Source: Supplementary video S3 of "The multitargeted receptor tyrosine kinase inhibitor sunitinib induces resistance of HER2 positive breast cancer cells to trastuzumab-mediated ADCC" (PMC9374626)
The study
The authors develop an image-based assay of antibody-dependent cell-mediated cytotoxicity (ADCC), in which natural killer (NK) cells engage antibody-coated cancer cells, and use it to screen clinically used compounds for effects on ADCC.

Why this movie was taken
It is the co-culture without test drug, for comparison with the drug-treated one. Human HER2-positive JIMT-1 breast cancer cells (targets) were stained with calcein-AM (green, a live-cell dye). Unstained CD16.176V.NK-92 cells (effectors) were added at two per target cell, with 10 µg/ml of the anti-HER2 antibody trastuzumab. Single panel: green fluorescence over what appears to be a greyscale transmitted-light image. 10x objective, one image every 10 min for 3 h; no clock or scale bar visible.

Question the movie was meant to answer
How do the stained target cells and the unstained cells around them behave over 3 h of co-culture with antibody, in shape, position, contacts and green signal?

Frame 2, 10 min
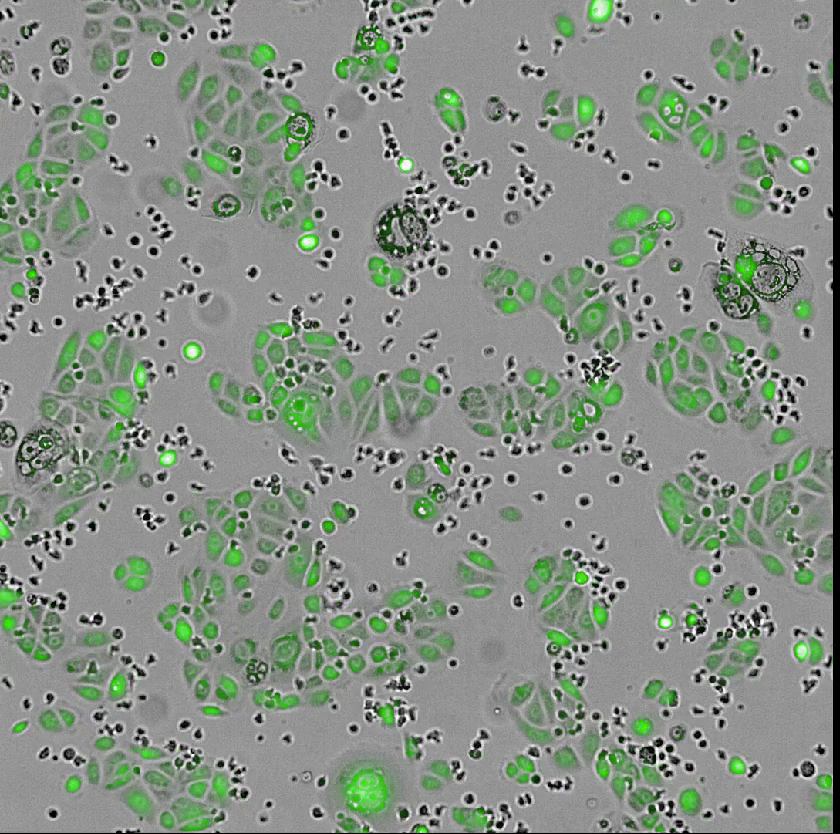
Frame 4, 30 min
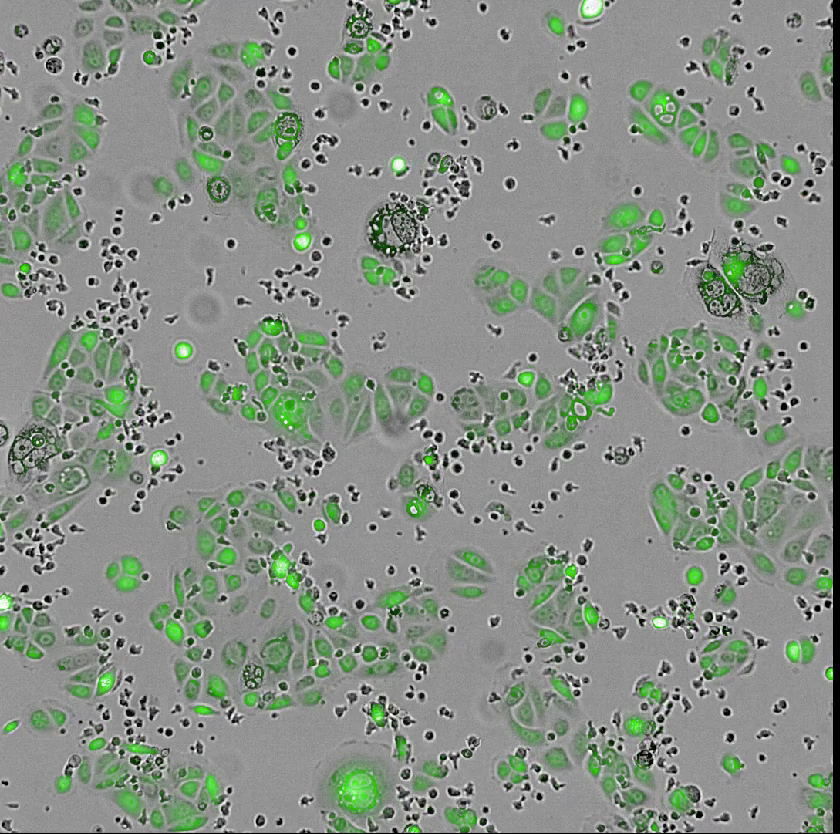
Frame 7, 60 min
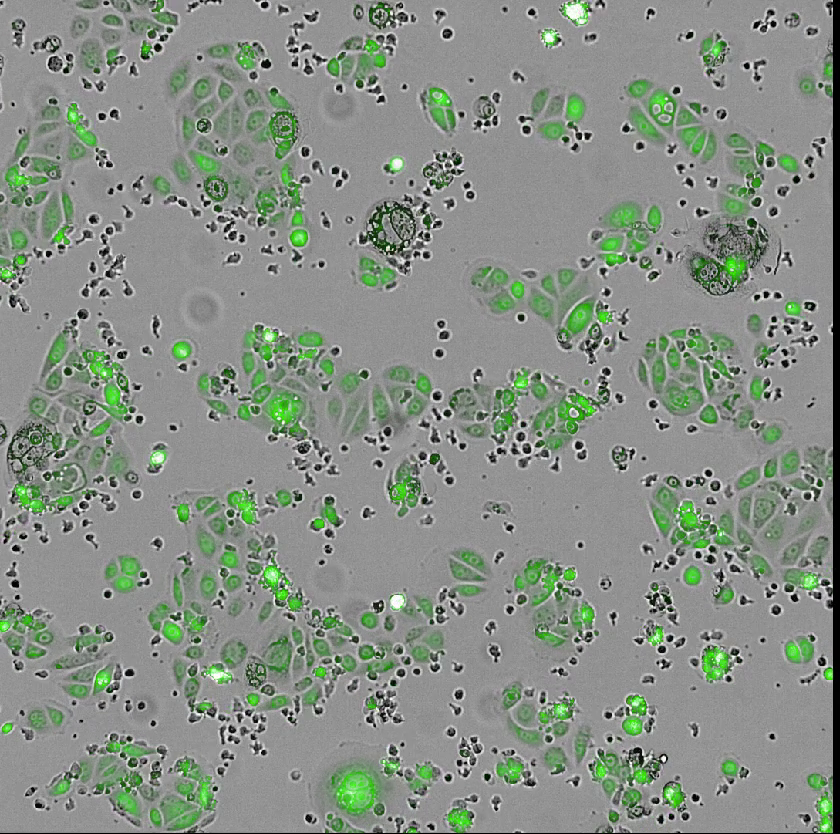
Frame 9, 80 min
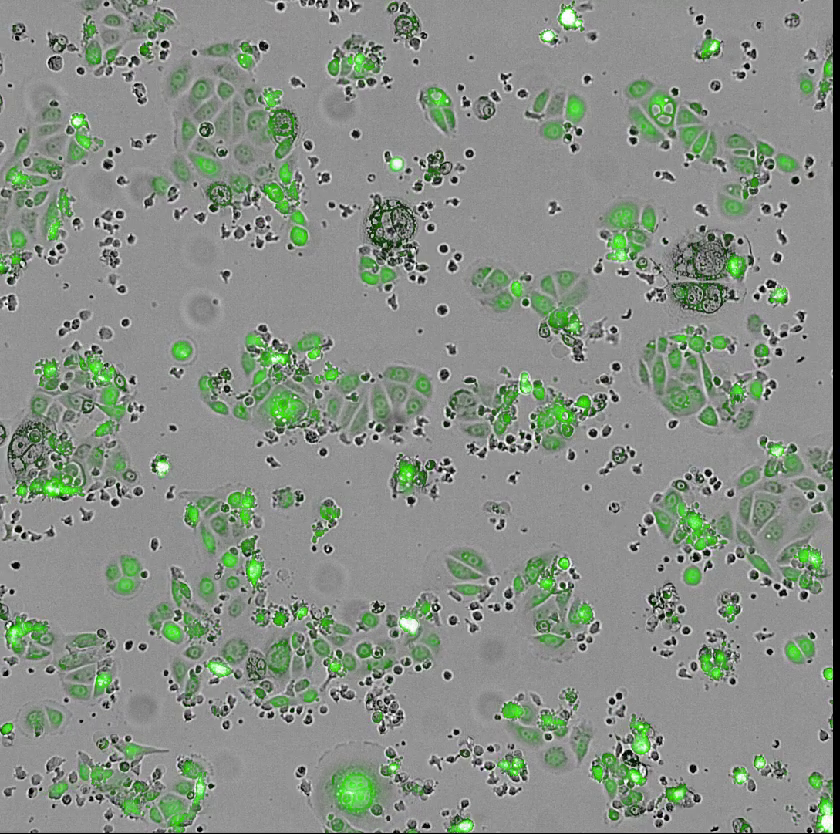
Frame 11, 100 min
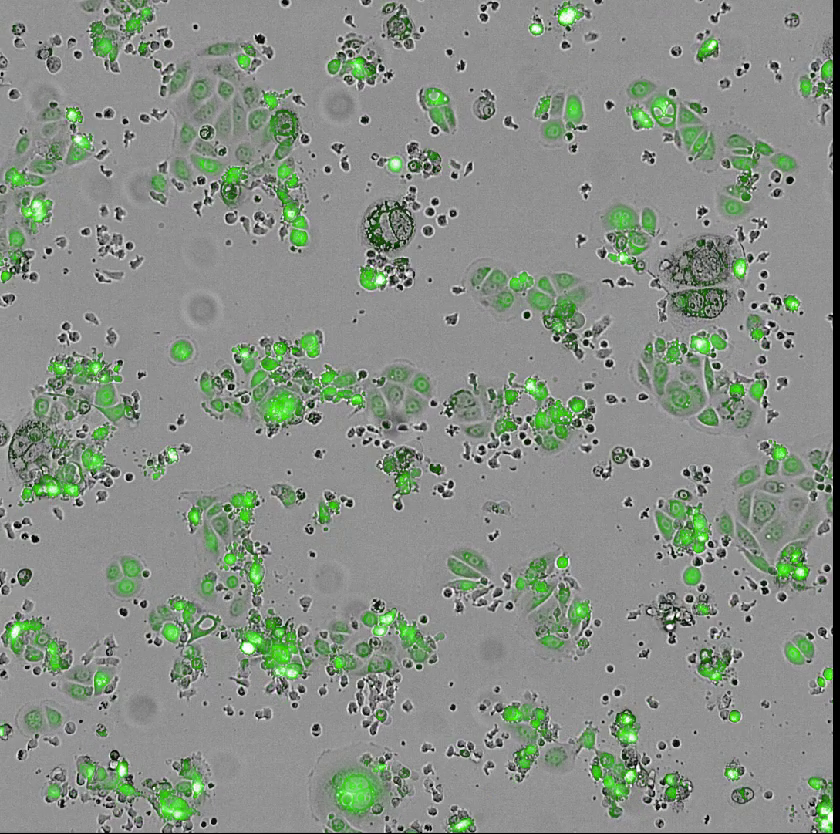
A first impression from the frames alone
Two death courses in one culture: rapid dye loss, or contraction with dye kept. Seen: one bright spindle target loses most of its calcein between 20 and 30 min and persists as a dark, shrunken remnant. Most later casualties instead contract, brighten and keep calcein for tens of minutes, and an isolated one breaks into dye-bearing pieces at 90 to 100 min. Known: perforin-dominated injury can lyse a cell quickly, while granzyme entry with a resealed membrane favours apoptosis, and NK cells can change from granzyme to death-receptor killing over serial kills. Inference: hit strength, membrane repair or effector history may choose the course. A calcein-release readout would score these deaths very differently.

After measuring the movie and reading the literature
Killed cancer cells either leak or keep dye
When killer cells attack antibody-coated breast cancer cells, one bright target lost most of its green dye within ten minutes and left a dark shell, while 7 of 10 clearly dying cells in a random sample shrank or broke up and stayed green, a contrast already described for natural killer cells.

No death dye, caspase reporter or inhibitor was used, and the NK cells are unlabelled, so the cause of each death course is untested. What the movie does show is that trastuzumab-coated JIMT-1 cells attacked by CD16 NK-92 cells do not all look alike as they die.

In a random sample of 24 targets, 10 died in a way that could be classified: 7 contracted or fragmented and stayed green, 2 became dark shells in place, and 1 blebbed and then became a shell. Four survived, 8 were unclear and 2 were not scorable. One of the 2 shells is the reader's spindle cell, and the scoring was by one eye, unblinded.

The spindle cell is touched by NK cells from 10 min and is bright at 20 min. By 30 min it has lost 75% of its green, and 84% by 40 min. Nine neighbouring peaks keep 0.86 to 1.24 of theirs and the field median is 0.98, which excludes bleaching, drift or display scaling. Focus changed at the same step, so the dark outline is partly optical. The shell stands until about 90 min. Three dim cells follow a similar course with smaller drops of 38 to 57%; only the spindle cell is abrupt by a 75% rule.

Contracted cells brighten; one keeps its summed green as its peak rises from 118 to 175, as expected of the same dye in a smaller body, though another gains summed green. One contracted at 50 min is still bright at 180 min, with less summed green in its box. The isolated target sheds green pieces at 90 to 110 min. At least two cells contract or bleb first and then become shells, so these are tendencies with mixed forms.

Under sunitinib no shell was found among five candidates, weak evidence because the detector misses dim shells.

Early membrane rupture in a few cells and apoptosis-like death in more is the best inference. Necroptosis, or one sequence with variable delay, remain open. Hit strength, repair and killer history cannot be addressed.

The paper uses the movie only to show killing and its inhibition. Its figures, including Supplementary Fig S2, show 0 and 3 h overlays and bulk assays, with no comparison of death courses. The contrast is in print: fast and slow calcein loss under NK attack, calcein kept in apoptotic bodies, and mixed modes in epithelial targets. Only the pairing of cells and antibody is new.

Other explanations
1) One sequence with different delays, all cells contracting and later leaking. For: cells C and no. 21. Against: the spindle cell, B, D and no. 2 keep an adherent outline with the nucleus in place; no. 9 stays contracted and bright from 50 to 180 min. About 30%, overlapping with the best explanation.
2) Spindle cell already compromised (bright and narrow at the start): about 15%; its green was stable or rising for 20 min, but it is one cell.
3) Granzyme-induced necroptosis rather than direct perforin lysis (PMC8323222): about 20%, cannot be separated here.
4) Artefact for the spindle cell's green loss: under 3%, neighbours kept 0.86-1.24. For the dim shells, focus or overlap could account for part of the drop: about 20%.
5) Brightening is the same dye in a smaller, thicker cell: likely, about 75%; no. 0 keeps its summed green, but no. 6 rises from 13 to 22 in its box, which pure geometry does not predict unless focus or height matters.

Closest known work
Nearest: PMC2980494 (opened by passages). Calcein time-lapse of NK targets gives two patterns: an almost instant drop over 75% with swelling and bursting (about 30% of 117 kills), or a partial drop with slow leakage, half of these blebbing. Same dye and same contrast; differs in suspension 221 targets in microwells, no antibody, bursting rather than a standing shell. By its 75% rule only the spindle cell here is fast, and only just.
PMC4619620 (opened): calcein stays in apoptotic bodies after NK lysis, so release assays underestimate killing. This is the reader's readout inference; suspension tumour lines.
PMC8323222 (opened): adherent epithelial cancer cells die by necrotic or apoptotic modes from primary NK cells; necrotic deaths mostly in the first 3 h. No antibody; FRET reporter and propidium iodide.
PMC8008054 (opened): anti-CD20 ADCC in microwells; suggests mechanism may vary between kills.
PMC4820656 (opened): microwell calcein screening, no direct match in the passages read.
PMC9043813 (abstract only): primary necrosis, apoptosis and secondary necrosis caused by T cells. Prager 2019 (granzyme to death-receptor switch) seen only as a citation.
Left as new: only the pairing of CD16 NK-92, trastuzumab and JIMT-1.

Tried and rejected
Automatic counting of fast dye loss: most hits were displacement, merging or detachment, and it missed a dim shell, so no frequency is taken from it. Automatic tracking of contracted cells: tracks jumped to neighbours and are not used. Piece counts for the isolated cell included neighbours; the images were used instead. Box sums in a check include neighbours and are indicative only. Comparing total green between movies as a measure of release: sunitinib loses 45% against 15% although few cells die, so bleaching, leakage, drug fluorescence or display scaling differ. The earlier statement that most casualties keep dye was unsupported by a count and is now limited to 7 of 10. Frame 20 duplicates frame 19.

